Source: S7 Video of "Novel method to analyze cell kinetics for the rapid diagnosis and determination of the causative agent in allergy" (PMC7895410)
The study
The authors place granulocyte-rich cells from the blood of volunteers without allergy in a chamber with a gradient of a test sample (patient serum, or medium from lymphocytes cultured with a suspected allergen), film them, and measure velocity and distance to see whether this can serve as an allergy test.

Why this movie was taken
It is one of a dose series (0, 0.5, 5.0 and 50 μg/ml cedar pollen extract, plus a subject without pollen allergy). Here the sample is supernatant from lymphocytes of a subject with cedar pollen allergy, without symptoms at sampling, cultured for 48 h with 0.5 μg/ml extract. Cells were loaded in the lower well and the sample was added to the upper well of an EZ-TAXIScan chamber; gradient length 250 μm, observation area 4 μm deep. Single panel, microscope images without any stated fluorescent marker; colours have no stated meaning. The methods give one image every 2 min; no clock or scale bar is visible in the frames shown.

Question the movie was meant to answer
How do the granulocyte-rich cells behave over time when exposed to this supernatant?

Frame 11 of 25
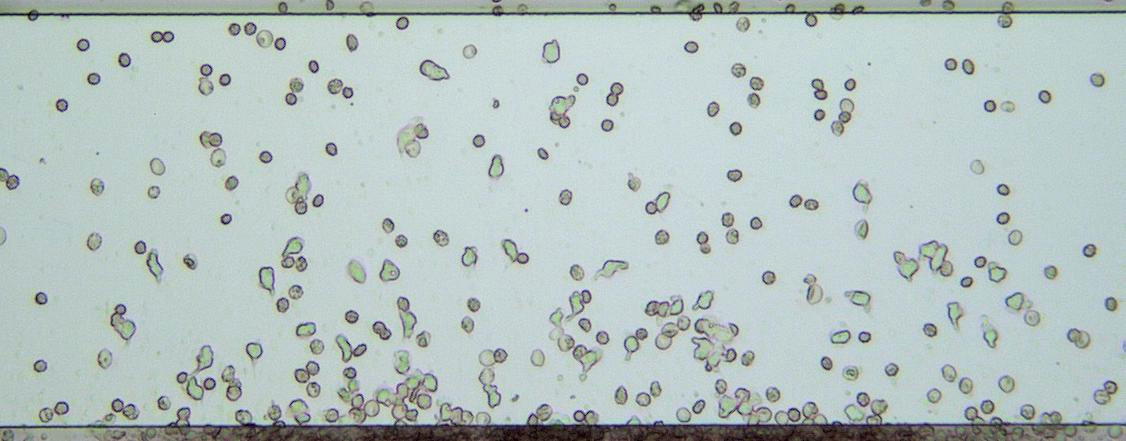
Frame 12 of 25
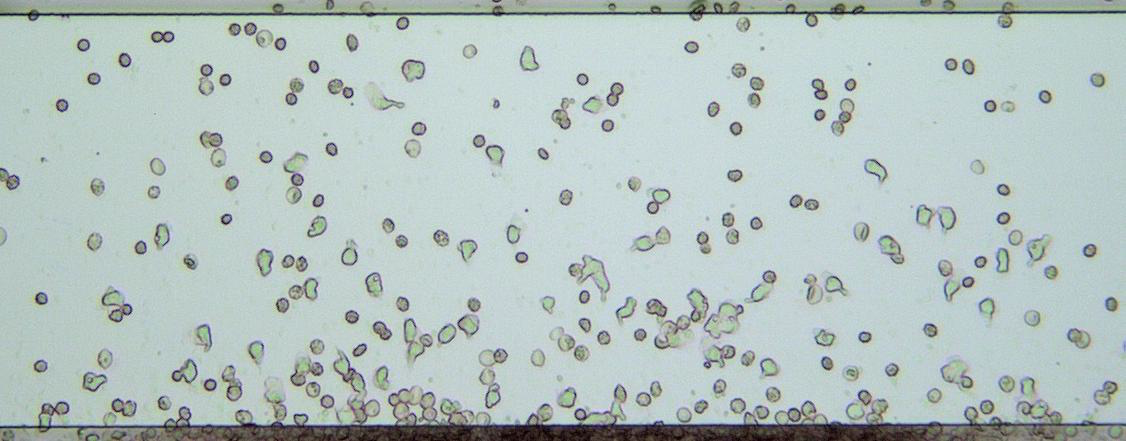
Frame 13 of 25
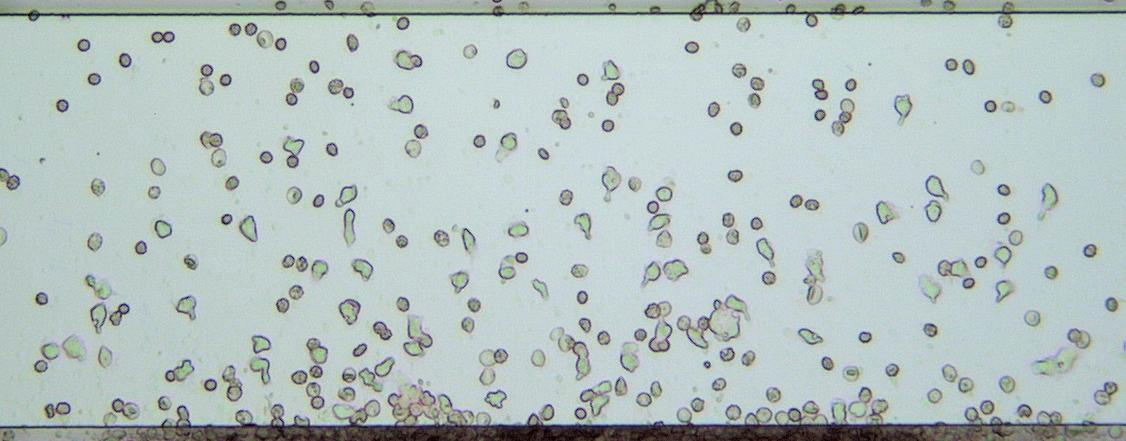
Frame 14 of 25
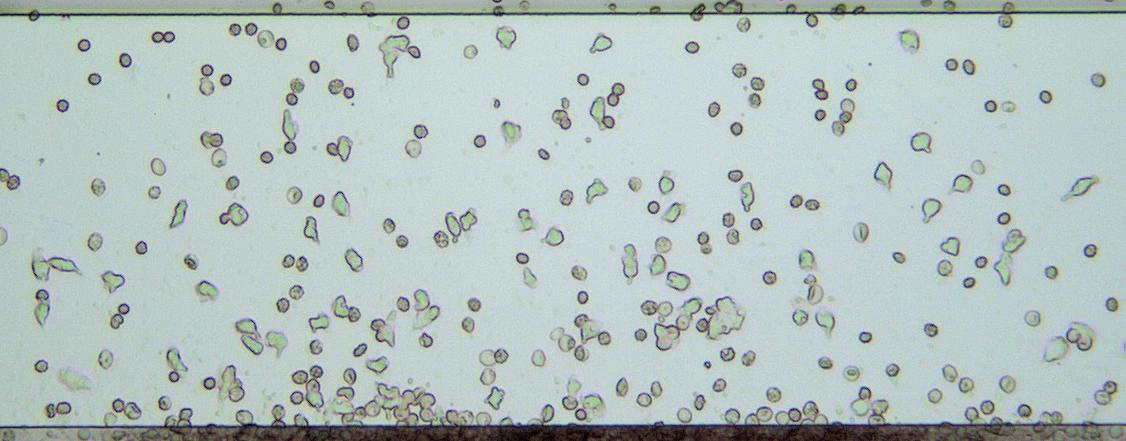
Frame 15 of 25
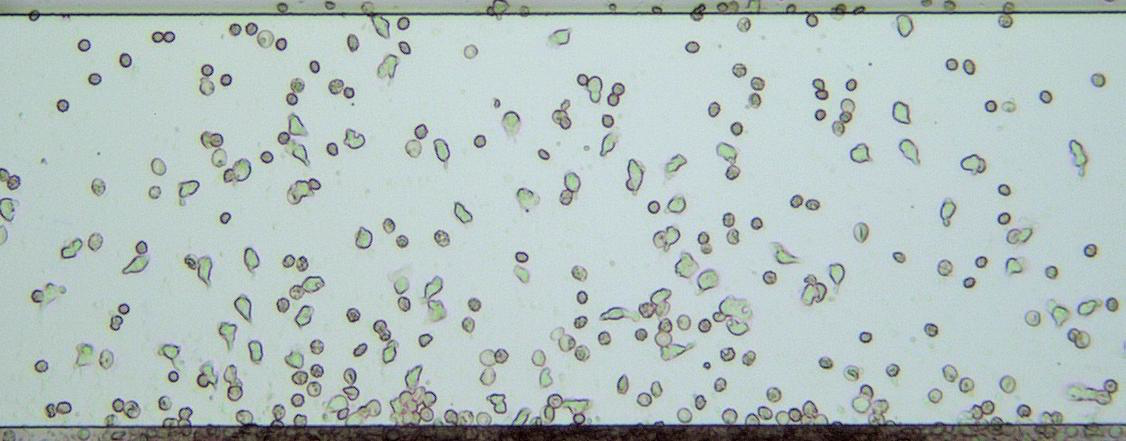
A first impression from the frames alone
Crawling granulocytes drag, push and redistribute probable red cells. Frames: rounded cells that stay fixed for many frames move mainly when a crawler touches them. One follows a crawler's rear over several intervals in frames 11-16, one is stretched into a spindle in frame 22 and relaxes by 23, and isolated neighbours stay put. Inference: uropod adhesion transmits contractile force to passive cells, and the load may slow migration, so a velocity-based allergy test could depend on red-cell contamination. Pushing in the 4 μm gap could explain some cases.

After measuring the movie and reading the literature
Crawling white cells shove and sometimes tow bystanders
In this thin chamber, small round passive cells (probably red cells) stay put until a crawling white cell reaches them (77 of 468 contacted steps moved, against 2 of 572 untouched); they are more often pushed than trailed behind, and whether this slows the crawlers is not settled.

What is missing comes first: nothing is labelled, frames are two minutes apart, and no adhesion was blocked, so the cause of any pulling is untested. Effects on the allergy test are also unsettled.

Between the crawling granulocytes lie small dark round cells, probably red cells left in the granulocyte layer; the paper states no lysis step. After removing smooth drift, I followed round cells that had been at rest. With a crawler within 14 px, 77 of 468 cell-steps showed a shift; with none within 30 px, 2 of 572 did. The effect fades over about one cell diameter. Most, not all, of the 26 largest moves show a crawler arriving as the cell leaves its place; several are tracking errors. Most contacts, 84%, move nothing.

The same contact excess appears without allergen (S6, 82/554 vs 11/746) and with PHA supernatant (S1, 107/479 vs 0/52). S2 shows it in crops only, S9 agrees without crop checks, and S10 is uninformative, with 6 of 46 far cells also scored as moved.

In the main movie, pushing is commoner: the cell lay ahead of the nearest crawler in 34 of 53 scored moves, behind in 13, beside in 6. Towing is seen in three runs picked by eye. In the first reader's example a cell follows a crawler closely in frames 11-14, then parts from it by 16, some 50 um up the terrace. The best hint of adhesion is a pale disc, still until frame 20, lens-shaped beside a crawler's thin tail in 21, round and partly returned in 22. Of three spindles, one persists with no visible crawler, so shape alone does not show pulling.

Slowing is not established. Median steps are equal, free or touching (12.3, 12.4, 13.0 px). Against that, the unfiltered comparison gave 6.4 px in contact and 12.2 free, upward progress stays lower in contact after filtering (5.7 and 6.6 vs 7.9 px), and the filter may discard stalled cells.

The source text and Fig 4, which shows this experiment, do not report it. The nearest paper opened is Dictyostelium towing beads that are still until touched (PMC6364505); Neisseria riding the neutrophil uropod is next (PMC3174955). What is new is only the setting and the counts: a modest new case of known amoeboid shoving and cargo movement. Filming at 5 s or faster with labelled, depleted or spiked red cells would settle pulling and load.

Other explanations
(1) Bulk flow or drift: <1% as main cause; untouched neighbours stay (2/572). (2) Independent motility of the round cells: 2%; a few small shifts without a crawler at the snapshot (T11, T14) follow recent contact and are unsampled, not proven. (3) Identity swaps and mask errors: certainly part of the near-group excess, 5% as main cause; isolated vacated cells in crops argue against. (4) Pushing only, with apparent following from repeated pushes or other crawlers: 30%; favoured by 34 vs 13 and by the cell leaving the crawler in frames 15-16 of the named run, disfavoured by the disc near the tail in frame 21. (5) Spindles from attachment to glass or a neighbour, or edge-on view: fits the persistent spindle (frames 18-22); contractile pulling fits the frame 21 disc better. (6) Slower crawlers being caught next to passive cells, rather than slowed by them: cannot be separated here.

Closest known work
Nearest opened: PMC6364505 (passages), Dictyostelium drag adhering particles; particles are still until touched, 24 of 44 collisions attach, carried beads about 4 vs 5.5 um/min for free cells. Same: passive objects moved only on contact with amoeboid cells, including in closed chambers and up gradients. Differs: amoebae and beads, carriage not shoving. PMC3174955 (passages), Neisseria hitchhike on the human neutrophil uropod. Same: rear adhesion and transport; differs: pilus-dependent bacteria. Abstract openings only: PMC12307229 and PMC12889812, leukocytes pushing surroundings; PMC9630475, EZ-TAXIScan uropod retraction defect. Left as new: only the setting, blood granulocytes displacing probable red cells in a chemotaxis test chamber, with counts; the searches were few and open-access only.

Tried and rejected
Drift or flow as cause: rejected. Rear towing as the general rule: rejected, 13 behind vs 34 ahead. Strong net transport to the sample: not supported, mean 1.7 px up per displaced step here, near zero in S6 (0.12 px the other way) and S10 (0.28 px the other way), 2.0-2.5 px up in S1, S2, S9. Load slowing crawlers: not settled; strong in the unfiltered cut, absent in medians after filtering, upward progress still lower in contact. Within-cell pairs are too few: free to touching-static 14.9 to 20.2 px (12), free to touching-moving 14.0 to 18.6 (9), touching-static to touching-moving 9.9 to 7.1 (12). S10 as a control: uninformative.

